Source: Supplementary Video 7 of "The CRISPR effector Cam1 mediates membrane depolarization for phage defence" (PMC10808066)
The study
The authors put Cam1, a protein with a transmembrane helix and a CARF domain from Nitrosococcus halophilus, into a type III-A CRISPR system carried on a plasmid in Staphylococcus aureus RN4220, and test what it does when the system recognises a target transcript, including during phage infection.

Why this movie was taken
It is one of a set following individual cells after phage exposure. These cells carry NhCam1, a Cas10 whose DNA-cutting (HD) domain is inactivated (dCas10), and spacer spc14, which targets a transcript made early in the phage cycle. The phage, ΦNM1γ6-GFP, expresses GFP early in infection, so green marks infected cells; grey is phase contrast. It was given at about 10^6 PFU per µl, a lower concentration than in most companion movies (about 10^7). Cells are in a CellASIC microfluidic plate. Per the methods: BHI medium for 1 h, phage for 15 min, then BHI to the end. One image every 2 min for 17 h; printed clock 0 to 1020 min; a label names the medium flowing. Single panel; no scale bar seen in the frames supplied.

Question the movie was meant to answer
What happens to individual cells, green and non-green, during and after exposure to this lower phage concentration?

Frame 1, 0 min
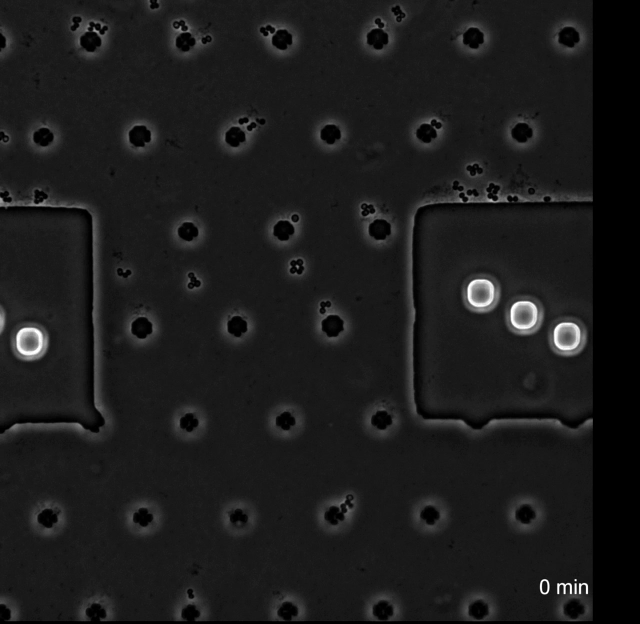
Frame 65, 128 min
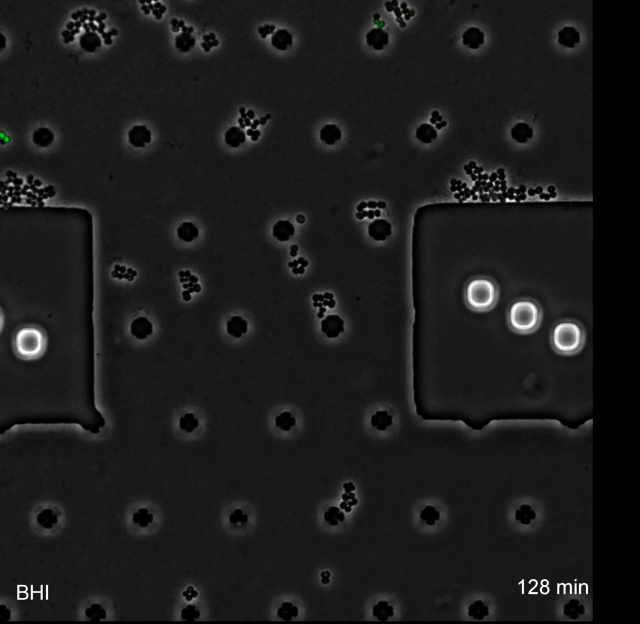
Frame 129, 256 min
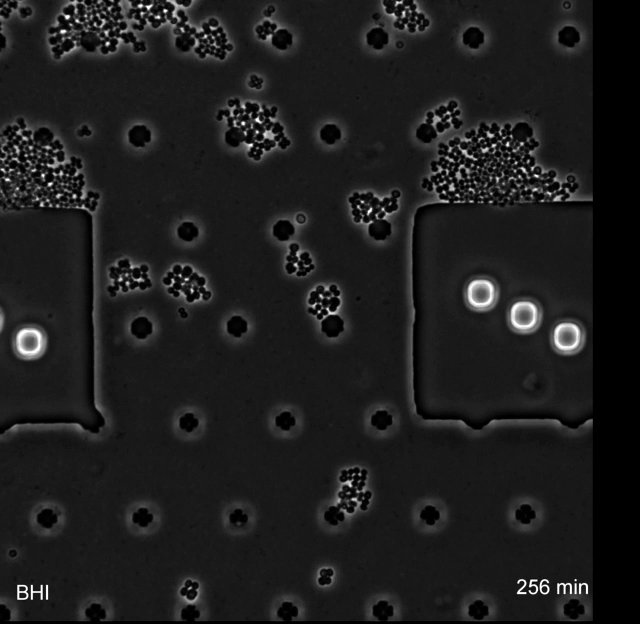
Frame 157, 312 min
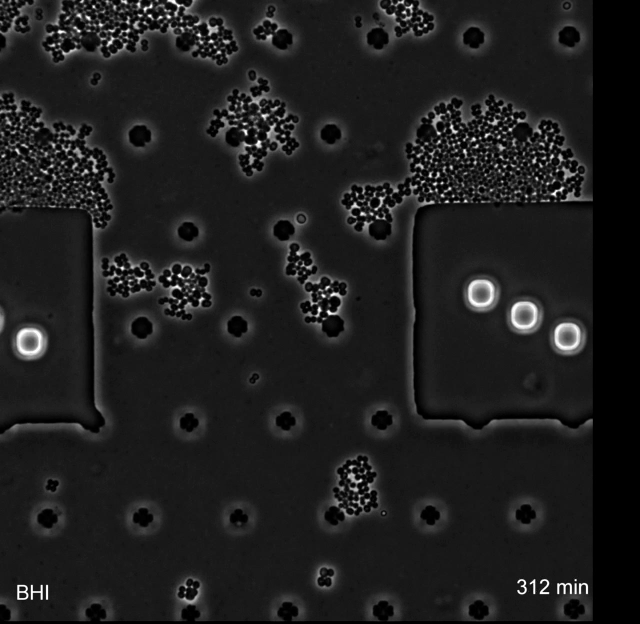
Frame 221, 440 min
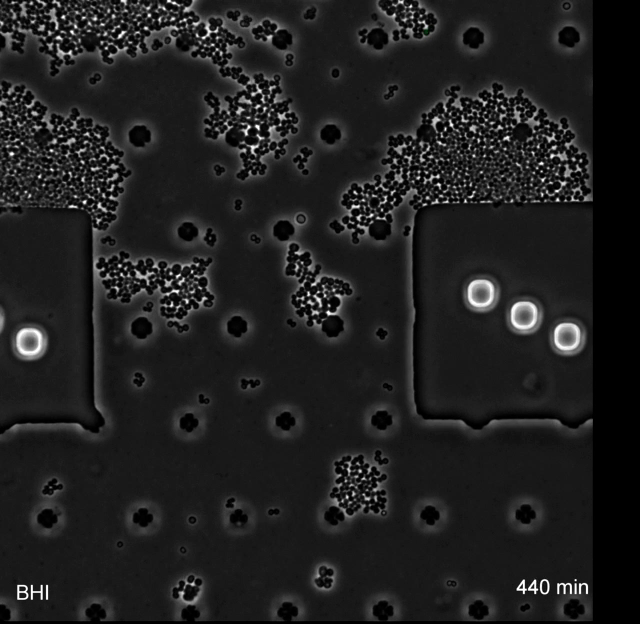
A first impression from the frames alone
First-round infections come as adjacent pairs, suggesting infected mothers that divided or a shared hit. Seen (notes and sheets): GFP appears in only four first-round cells, as two adjacent cells in each of two separate groups, while the many other groups stay negative. The members of each pair brighten at about the same time (near 100 and near 112 min). At sparse infection, independent hits would more often give scattered single positives. Inference: one phage may have entered a mother cell that then divided, or a pair not yet separated by a septum, so both daughters express GFP; phage aggregates or locally retained phage are alternatives. If infected mothers did divide, the infected host was not arrested at once, which bears on how fast Cam1 acts. Both daughters later lysing would require phage genomes in each.

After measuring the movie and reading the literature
Green cell pairs were neighbours, not newborn sisters
In this one movie, neither of the two pairs of neighbouring bacteria that lit up first after a sparse phage exposure traces to one mother infected and then divided: the partners descend from cells that were already separate before phage arrived, though why neighbours lit up together was not tested.

What cannot be tested comes first: these movies carry no phage-DNA label or plasmid marker, and no other sparse field of this strain was available, so the cause of the clumping is open and the result rests on two pairs.

The first reader saw GFP after the low-dose pulse in two adjacent cells in each of two groups, and suggested an infected mother that divided. The pattern is real for bright cells; the explanation fails in 2 of 2 pairs.

Group A is cut by the left edge; group B lies above an upper pillar. Partners start within 2 min, A at 98-100 and B at 108-110 min, then lose GFP at 134/136 and 140/156 min. A third group has faint, block-shaped green and later one intact dim cell.

In B two distinct cells exist from 0 min. The upper splits at 94-96 min, after the pulse. The green cells are the lower founder and the inner daughter; the outer daughter is dark until about 180 min. In A the right cell appears to split at 24-26 min, before phage. The green cells are right plus the separate upper cell; bottom is dark until about 162 min. The reader's refutation test is met in A directly, and in B for both founders. Cells are only 6 pixels wide.

Adjacency says little, because each visible group has about three cells. Clumping by group is unlikely by chance (P near or below 0.001, post hoc, slightly inflated count). Touching green cells also had similar onsets in Videos 10 and 6 (8 and 9 pairs, incomplete detection). In Video 4 eight touching cells turn green while adjoining cells stay dark, but there four cells became eight during the pulse, so infected mothers dividing is not excluded.

Shared local exposure is the likelier cause. A clone with weak defence would fit 6 of 6 visible cells of A and B being lost when the paper says such cells do not lyse; but green area also falls strongly in Video 6, which weakens this. Escape-mutant phage is not excluded. Second-round onset 22-28 min after neighbouring loss fits local spread.

The paper reports only that fewer cells turn green and others proliferate. Vulnerability of clonal arrangements was argued before, and P22 sisters can differ in phage content. No conclusion about Cam1 speed follows: the one division before GFP left one green and one dark daughter.

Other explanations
1. Infected mother divides into two green daughters (about 5% for these two pairs). For: onset within 2 min. Against: tracing, 2 of 2. NOT excluded in Video 4: four cells of the green subcluster at 58 min are eight by 74-78 min, during the pulse, and all eight turn green, so division of infected mothers is possible there.
2. Partners joined by an incomplete septum (about 3%). Against: separate round cells throughout the pulse and, in B, GFP lost 16 min apart. Founders touching at 0 min may be sisters of a division before the movie; that does not make them one cell at the pulse.
3. Chance (about 5%): P about 1e-3 or lower for random placement, but post hoc, one field.
4. Compression or glow (under 3% for bright pairs; quite possible for group C blocks). Two peaks of 80-160 levels vanish separately.
5. B's upper cell already septated at infection, or phage DNA staying in one half: compatible with one green and one dark daughter, untested, does not explain the pair.

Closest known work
Nearest opened: PMC3386622. Abedon argues that cells in clonal arrangements, staphylococci included, are bigger targets and that neighbours are especially exposed to phage released in the same group. Same: group clumping, neighbour second round. Differs: theoretical, no CRISPR. Left as new: only two traced examples in which the first-round neighbours are not newborn sisters.
PMC4697819 (opened): P22 carrier cell gives one daughter with phage DNA and one without. Same: unlike sisters. Differs: temperate phage, labelled DNA, phage-free siblings immune; here the dark sister later turns green and loses GFP.
PMC11708336 (opened): S. aureus type III-A, CellASIC, GFP phage; Cas10 HD mutant with early spacers shows absent or dim GFP with arrest. Differs: Csm6; no sister analysis in the passages read.
PMC4999543 (opened): abrupt daughter separation after septation in S. aureus.
PMC10561596 (search result only): single-cell CRISPR clearance in E. coli.

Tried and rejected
Mother-division: rejected for both pairs by tracing and, in B, kymograph; not rejected for Video 4. First count of 308 detections was inflated by pillars and edges; replaced by 214, still inflated. Automatic green-cell finder missed cells (2 of 4 main, 3 of 8 Video 4); it also gave 8 of 16 Video 10 groups a single cell, which I do not use as evidence on pairing because it merges touching cells. Literature searches found no staphylococcal sister-cell equivalent.

